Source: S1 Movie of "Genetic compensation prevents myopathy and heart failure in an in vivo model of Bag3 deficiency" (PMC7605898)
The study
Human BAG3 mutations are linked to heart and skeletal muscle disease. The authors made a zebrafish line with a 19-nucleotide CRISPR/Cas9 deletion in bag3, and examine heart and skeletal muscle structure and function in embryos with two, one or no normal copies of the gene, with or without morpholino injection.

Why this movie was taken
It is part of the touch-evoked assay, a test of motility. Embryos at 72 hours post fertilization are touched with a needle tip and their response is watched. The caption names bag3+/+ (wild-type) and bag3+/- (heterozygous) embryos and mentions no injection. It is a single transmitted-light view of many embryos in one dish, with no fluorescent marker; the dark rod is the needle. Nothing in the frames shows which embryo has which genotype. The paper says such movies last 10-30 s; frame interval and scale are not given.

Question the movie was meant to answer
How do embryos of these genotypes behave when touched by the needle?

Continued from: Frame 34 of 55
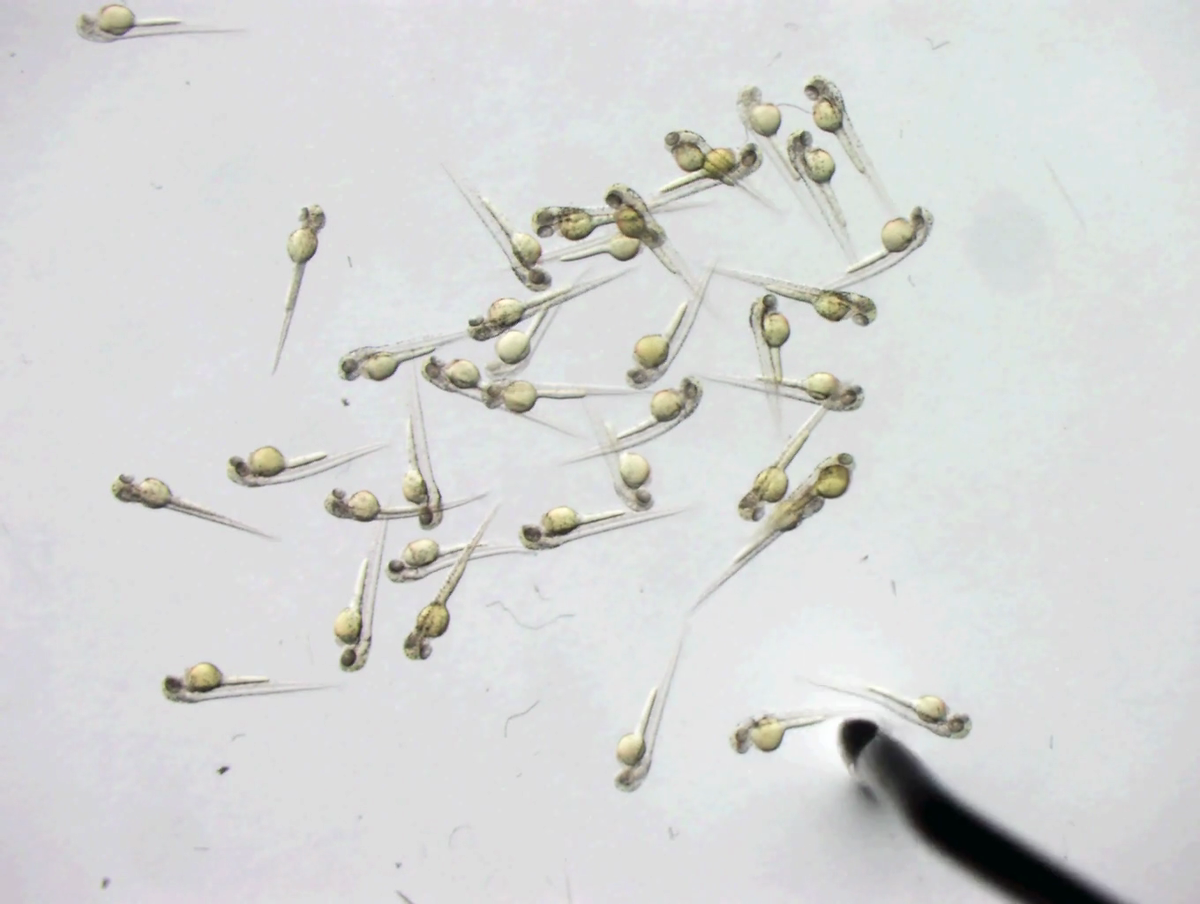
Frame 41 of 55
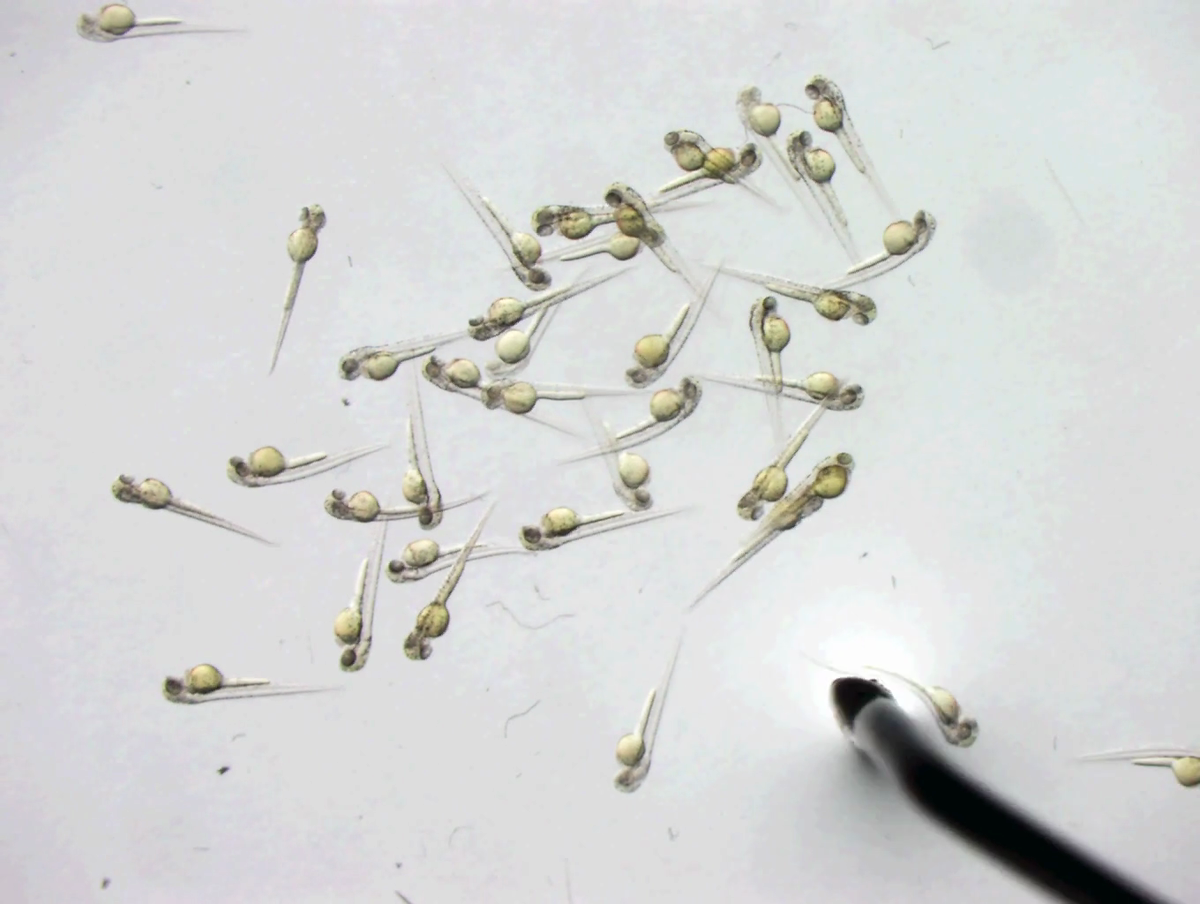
The embryo whose tail the needle had reached has now made an escape, so its touch circuit and trunk muscle work. It stayed straight at first, then blurred with its head swung sharply to one side while the yolk barely moved, as an initial C-bend would produce. Rohon-Beard input from the tail had probably crossed threshold. One frame later its place was empty, and after another a blurred swimmer appeared more than a body length away, then crossed beneath the shaft; it is most likely the same animal. This swimmer moves head first, covering about 0.8, 0.6 and then 0.2 body lengths per frame. At the field edge its tail is sharp and straight, suggesting that alternating motor drive is ending in a glide. Its path is nearly three body lengths, with a turn, and it ends about two and a half from the start.

The embryo left beside the needle has not escaped, though the tip passed over its trunk. Its trunk bows beside the tip, but its head and tail are unblurred and little displaced, favouring refraction or pressing over contraction. The cluster stays quiet, so this escape recruited no neighbours, and genotype remains unknown.

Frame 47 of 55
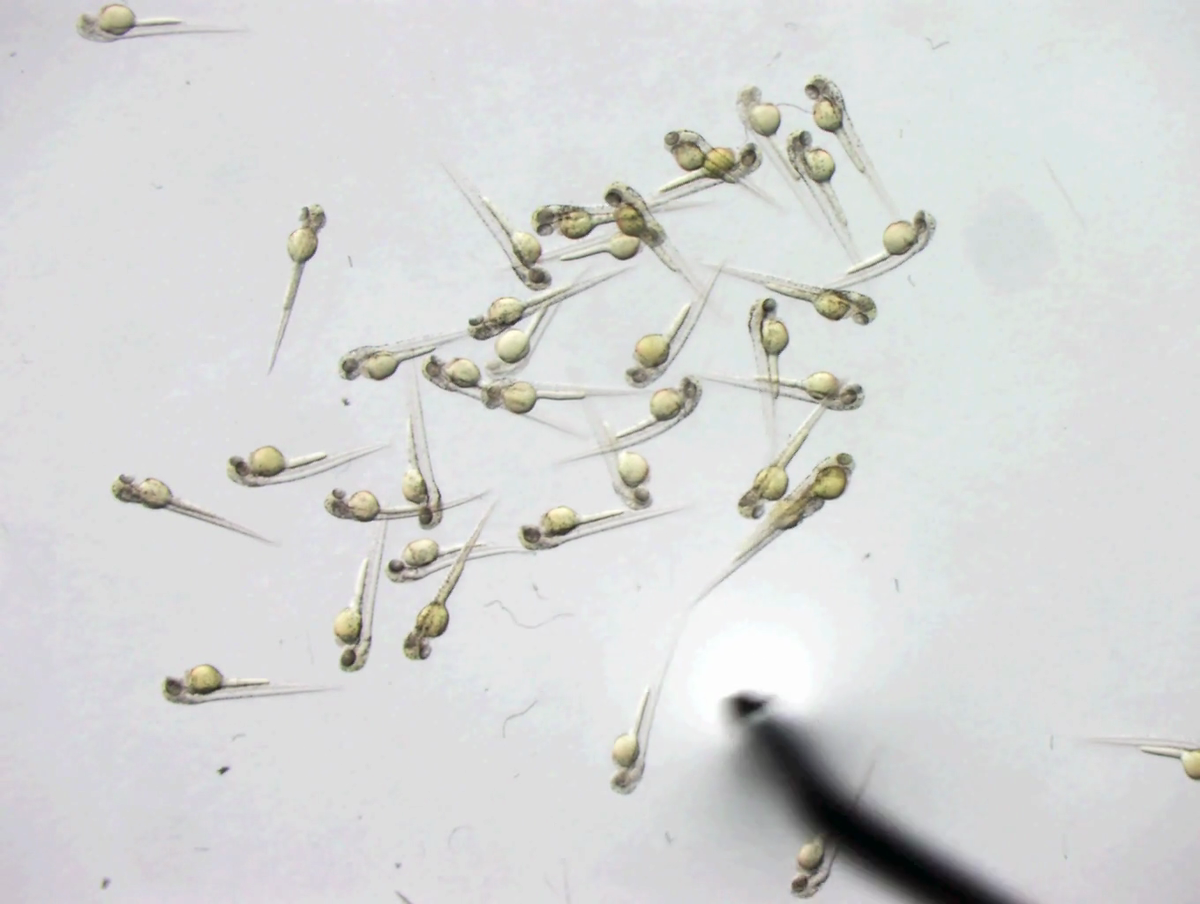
The embryo beside the needle has now escaped, so its earlier stillness was not an inability to respond. With the tip worked over its trunk and tail, skin where Rohon-Beard endings sense touch, it held its head and tail in place, then became a blurred arc on both sides of the shaft. By the next frame it lay across the shaft, about a body length away and turned well off its original heading. Refraction could distort the arc but not produce this lasting displacement, so the trunk muscle probably fired a C-bend followed by propulsive tail beats.

Its curved trunk then straightens and it slides head first about 0.15 body length per frame, suggesting that motor drive has ended and drag is stopping a glide. It has now covered a little over one body length. The short swim need not mean weak muscle. As the needle withdraws, nearby embryos drift slightly but none launches. Genotype remains unknown.

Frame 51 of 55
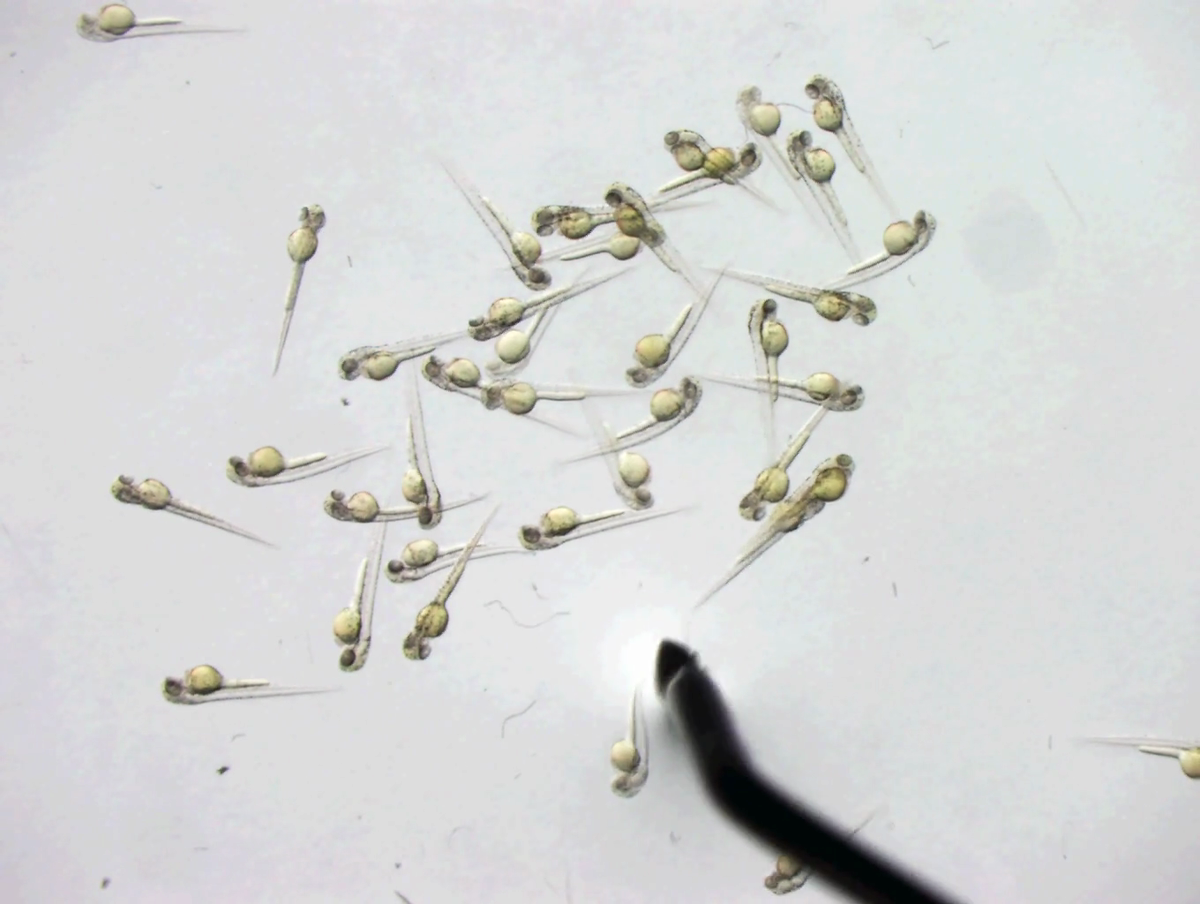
The embryo that last escaped has now come to rest, and the next one approached, a lone embryo below the cluster, has not responded. The escaper, partly hidden by the shaft, shifts only about 0.15 body length more, and this time sideways, the way the shaft has moved, rather than along its heading. It then holds nearly still with no renewed bend. Stirred water or refraction beside the shaft explains that better than swimming, which supports the earlier reading that motor drive had ended.

The needle meanwhile moved up beside the lone embryo's tail, toward its fine caudal end, where Rohon-Beard endings generally sense touch. The tail's angle changes slightly and its end is lost beside the tip, but the head and yolk barely move and nothing blurs. Nudging, refraction or the needle covering the tail explains this better than a C-bend. Contact is unproven, and earlier embryos escaped only after prolonged probing, so a response could still follow.

The cluster stays quiet, so needle movement alone again recruits no swimmers, and genotype remains unknown.

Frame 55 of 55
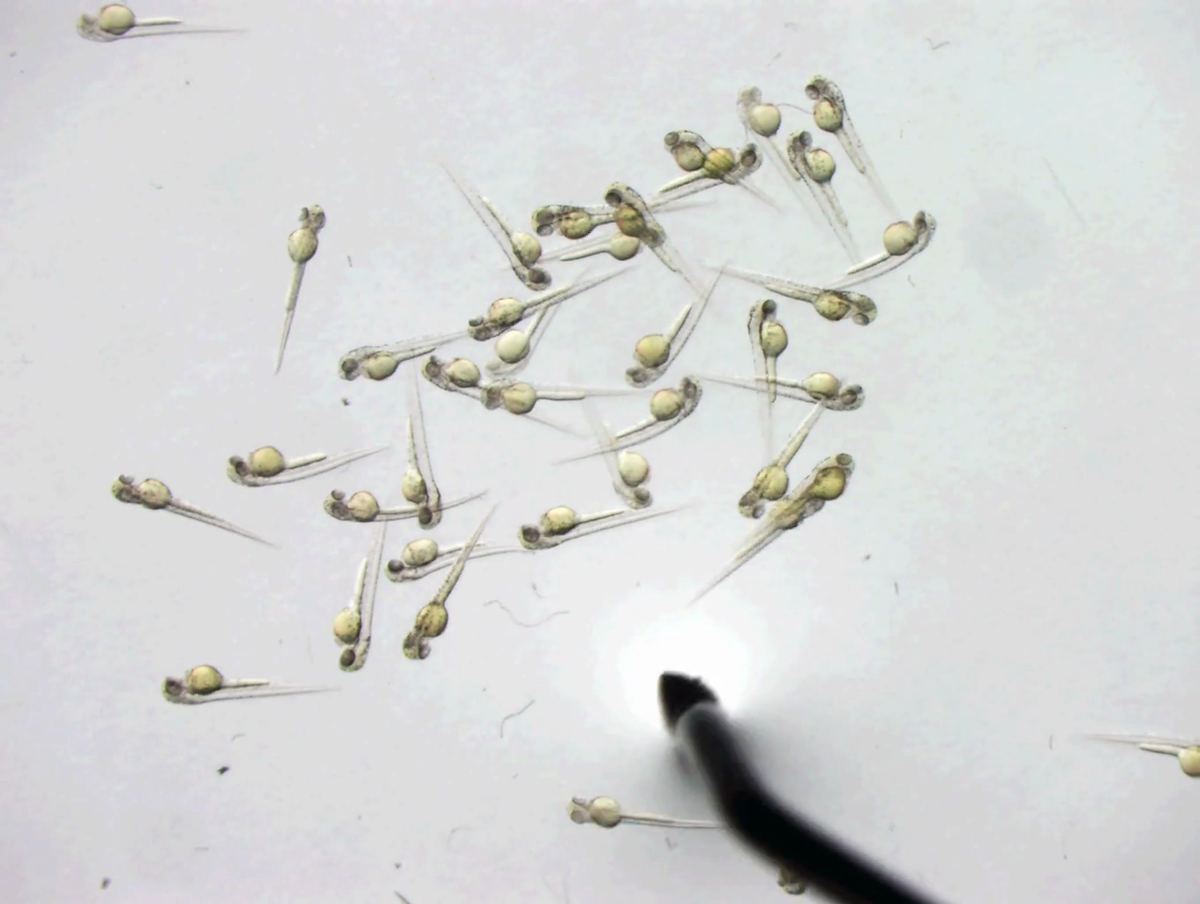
The lone embryo has now escaped after the needle pushed onto it, so its earlier stillness was not an inability to respond. It first became a blurred shape moved up against the tip, most of its body hidden by the shaft. By the next frame it lay beyond the shaft with its trunk curved and blurred, turned roughly a quarter turn from its original heading. Rohon-Beard input probably triggered a C-bend and a few tail beats, although the needle may have pushed the body at the start. It then straightened and slid head first only about a tenth of a body length before stopping, again like a glide ended by drag.

It finished only about a third of a body length away, but a brief bout or obstruction by the needle could explain that as well as weak muscle. The previous escaper, lying under the shaft, shifts and turns unblurred as the needle is worked, so it is probably moved or visually displaced by the needle rather than swimming. The cluster stayed still. Several probed embryos have thus shown working touch circuits and trunk muscle, but unknown genotypes and uneven stimulation prevent any comparison of wild-type with heterozygous embryos here.

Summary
In zebrafish generally, touch excites trigeminal or Rohon-Beard neurons, which drive hindbrain and spinal circuits. One-sided trunk contraction makes a C-bend, then alternating tail beats propel the fish. Here about 40 embryos began straight and still (frames 1-2). Unprobed embryos in the cluster started swimming at frame 5, and by frame 7 an isolated embryo probed at its tail had gone. The cluster activity spread over frames 8-9, displacing over a third of the embryos, possibly through body contact, and subsided over frames 10-14 as bouts ended in glides. Two cluster-edge embryos approached at the head or tail then showed no escape (10-18). Four further embryos did escape after probing near the tail or trunk, starting at frames 27, 36, 44 and 52. One left the field, one swam nearly three body lengths, one a little over one, and the last finished about a third of a body length away. These later escapes recruited no sustained swimming in others, and by frame 55 the cluster was at rest. No frame interval is given. If this movie lasts the 10-30 s stated for the paper, each step is roughly 0.2-0.6 s, far longer than a C-bend, so latency and peak speed cannot be read.

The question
Partly answered. Embryos in this dish can respond to the needle by bending and swimming away. This is clearest at frames 27, 36-41, 44-47 and 52-55, and inferred at frame 7 from the embryo's disappearance. Responders had held still until probing continued, while two approached embryos never visibly escaped (frames 10-18). Contact was unproven, so they cannot be called failures. Swimmers in frames 5-12 also show that unprobed muscle can generate thrust. The paper's other movies give a scale: embryos given MO-bag2 (S5) swim off after the needle reaches the tail, whereas most probed embryos given MO-bag3 (S2) let the needle deform them and stay nearby. The escapes here resemble the former. The movie cannot compare bag3+/+ with bag3+/- embryos, because genotypes are not marked. No gross paralysis is evident among responders, but subtle weakness, fatigue or fibre damage could be missed.

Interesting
1. Swimming spread through the cluster in frames 5-10, yet the escapes at frames 27 and 36 spread no such wave. Earlier bouts may have left neighbours refractory or habituated, or fewer were bumped. Repeated skin stimulation does habituate the C-start at 3-4 days, for about a minute (PMC6449028), but only after many pulses. About seven embryos started within one frame, so contacts were not resolved. Confidence is low. High-speed filming of groups and isolated embryos, with repeated calibrated touches, would test this.

2. Head approaches (frames 10 and 31) drew no immediate escape, whereas probing near the tail or trunk eventually did. Depth and pressure could explain this, or sensitivity may differ by region: head touch acts through hindbrain reticulospinal cells, while trunk touch can act within the spinal cord in younger embryos (PMC4904276). Confidence is low. A calibrated filament applied to head and tail, with calcium imaging of trigeminal and Rohon-Beard neurons, would separate these.

3. Escape distance ranged from about a third of a body length (frame 55) to nearly three along the path (frame 41). This could reflect touch strength, obstruction by the needle, arousal or muscle capacity, possibly including bag3 dose. The variation is visible but its cause is not. Blinded touches of equal force, high-speed tracking, later genotyping of each fish, and muscle force or birefringence measurements would test it.

